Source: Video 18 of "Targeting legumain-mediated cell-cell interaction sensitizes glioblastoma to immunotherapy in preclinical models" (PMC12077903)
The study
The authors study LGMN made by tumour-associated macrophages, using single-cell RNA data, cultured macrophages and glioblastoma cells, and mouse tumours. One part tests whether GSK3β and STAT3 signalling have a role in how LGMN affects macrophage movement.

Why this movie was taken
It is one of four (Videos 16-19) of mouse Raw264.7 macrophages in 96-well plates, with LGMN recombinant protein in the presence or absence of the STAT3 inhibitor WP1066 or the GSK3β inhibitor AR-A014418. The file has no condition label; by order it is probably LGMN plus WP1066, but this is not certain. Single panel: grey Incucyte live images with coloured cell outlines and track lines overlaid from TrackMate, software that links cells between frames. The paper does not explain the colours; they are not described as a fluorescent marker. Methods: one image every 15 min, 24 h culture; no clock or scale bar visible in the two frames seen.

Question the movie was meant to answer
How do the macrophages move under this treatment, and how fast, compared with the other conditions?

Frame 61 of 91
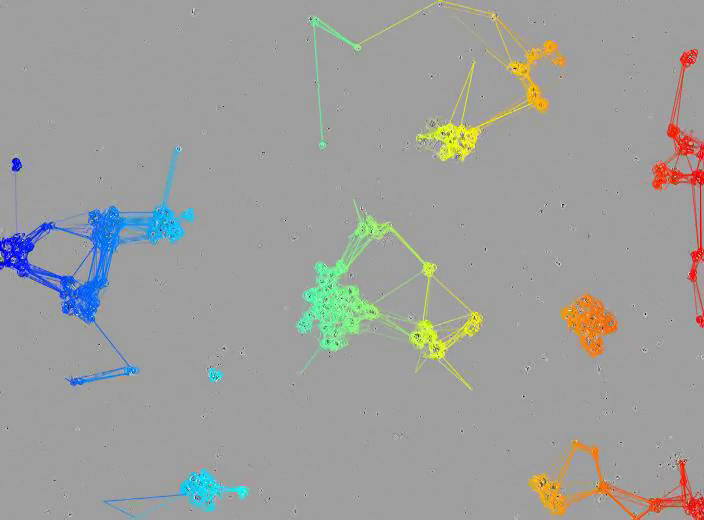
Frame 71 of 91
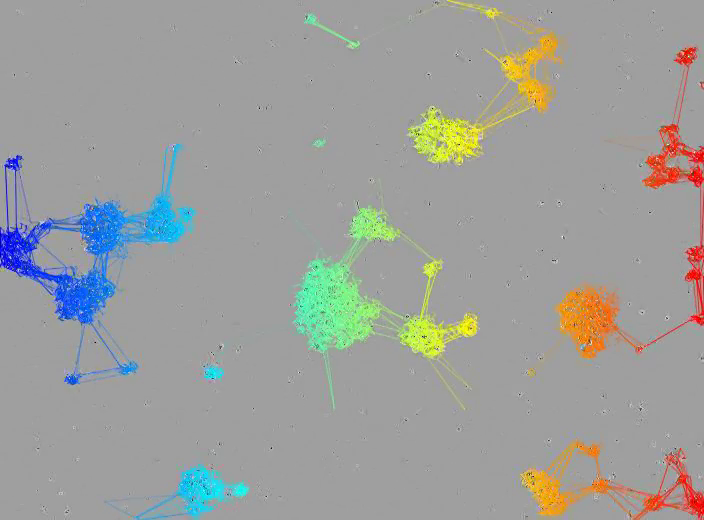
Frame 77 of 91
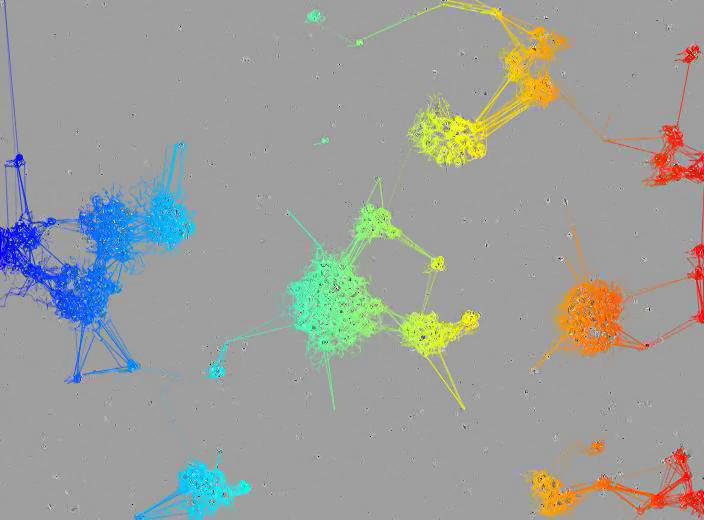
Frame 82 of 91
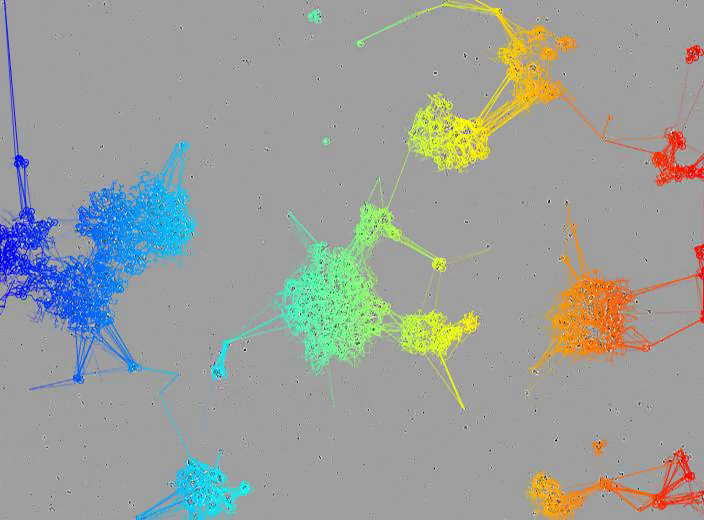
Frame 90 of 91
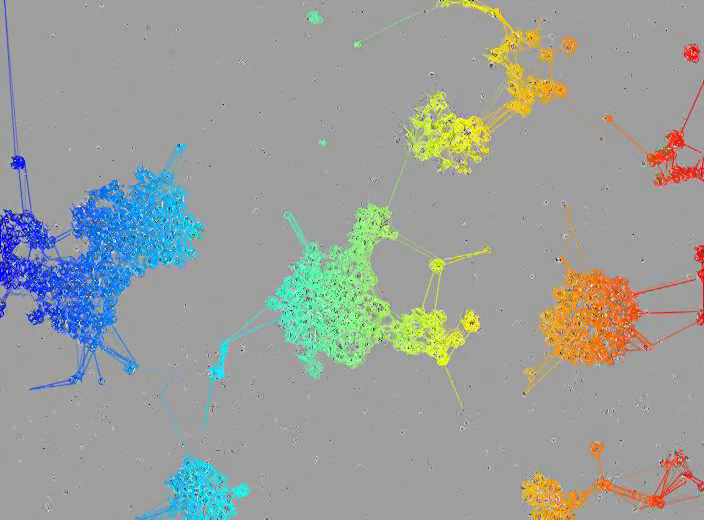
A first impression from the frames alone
Late expansion is limited to clusters; lone cells under the same optics do not widen. Seen: between about frames 61 and 85 the big clusters widen strongly and fill in, while at least two lone upper-centre cells keep roughly the same outline size. Inference: a uniform flattening of every cell, or a field-wide change in focus, should also have changed the lone cells. That leaves a contact- or density-dependent process (spreading, survival, division), or an error that affects only crowded tracks. Established: RAW264.7 division alone would not normally double area in a few hours.

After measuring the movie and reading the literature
Macrophage clusters expand late; lone-cell comparison unproven
Covered area in macrophage cultures rose about twofold late in five of five recordings, mostly in big clusters, but the contrast with non-spreading lone cells rests on two barely moving objects not shown to be live cells, so whether spreading needs cell contact cannot be told.

What could not be tested comes first. The claim that expansion needs clustering requires live single cells as a control, and raw images without the overlay. Neither exists here.

The late widening is there. Overlay-covered area in this field breaks at frame 61-62 and rises 2.2-fold by frame 85. All four large named clusters more than double by the end, while one at the right edge does not. Most of the ground taken later was nearly empty at frame 61, and spots of contrast inside clusters multiply. Track lines and merged outlines probably exaggerate the change.

It is not special to this treatment. The other four Raw264.7 movies opened, Videos 16, 17, 19 and 1, show breakpoints at frames 50-59 and rises of 1.75-2.27-fold. A shared plate event is not fully excluded: background grey and particle contrast do not step, but particle counts and background variation rise late.

The lone-cell contrast is literally true for two of two objects, and weak as a control. They do not widen, and one shrinks late. Their separation changes by at most about 5 px between epochs and ends where it began. They could be quiescent cells, dead cells or debris; this is unknown. Coloured outlines look like circles of one size, which would hide any widening, but every attempt to measure that failed its own control.

Across four movies the evidence on size is mixed. Four of four regions of 2500 px or more at least doubled and smaller classes have lower medians, which favours the first reader. Yet the rank correlation is weak (rho 0.22, p 0.08, n 62) and not significant in any single movie, and some small regions here grew strongly.

The likeliest account is ordinary: colonies of a dividing macrophage line grow and move outward. Area doubles in about 5-7 h after the break, too fast for division alone, so spreading or unstacking is inferred. Against simple flattening, area per dark spot falls overall. The cause is untested, and contact dependence remains open.

The paper plots speed only for this experiment (Fig 2B); its Raw264.7 proliferation curves in other treatments are smooth (Supplemental Fig 2). The nearest paper opened, PMC8923455, reports density-dependent growth in glioblastoma lines. What is left as new is the late area rise in these Raw264.7 movies, without a known cause.

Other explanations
1. Contact- or density-dependent spreading, survival or division (20%). For: 4 of 4 regions of 2500 px or more at least doubled, and smaller size classes have lower medians. Against: rank trend not significant in any of 4 movies, an edge cluster did not expand, lone control n=2 and unverified.
2. Detection or display error in crowded areas (12%). For: track lines and merged outlines inflate area and tracks look hairy from about frame 67. Against: ground mostly empty at frame 61 and spot texture appears there later. Likely contributes to the size of the effect.
3. Plate-wide event such as focus, plate move or schedule (6%). For: breakpoints at frames 50-62 in 5 of 5 Raw264.7 movies; 9-10 px jump at frame 72 in Videos 16 and 18; late rise in particle count and background SD. Against: jump follows onset; grey level and particle contrast do not step.
4. Treatment-specific effect (2%). Against: same rise in the other four Raw264.7 movies.

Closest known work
Nearest opened: PMC8923455 (passages): per-cell growth increases with local density in glioblastoma lines (Allee effect). Same: growth depends on crowding. Differs: cancer cells, division rather than area, no abrupt late expansion. Left as new: only the late rise in covered area of Raw264.7 cultures, whose cause is untested.
PMC12077903 (opened, source): same movies, speed only.
PMC7670479 (opened, passages): tracking method; does not settle whether these outlines are fixed-size.
PMC9671299 (search abstract only): density affects Raw264.7 osteoclast differentiation, a different outcome.
Searches 22, 24, 30 and 39 returned no direct match.

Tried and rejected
Outline diameter: three attempts failed their positive control (enlarged images gave the same, smaller or no values), so the idea that outlines are fixed-size circles, though they look so by eye, is not shown. A check medians were also unstable (main 9.0, 16.0, 10.0, 9.5 px). The breakpoint fit over all frames gave frame 20 for Video 19 and was replaced by a fit to frames 31-86, a choice made after seeing that failure. In that fit the 'before' slope was negative in Videos 17 and 1. Size-growth table: merged and vanished regions make it noisy. Dark-spot counts lie under the overlay and are not cell counts.

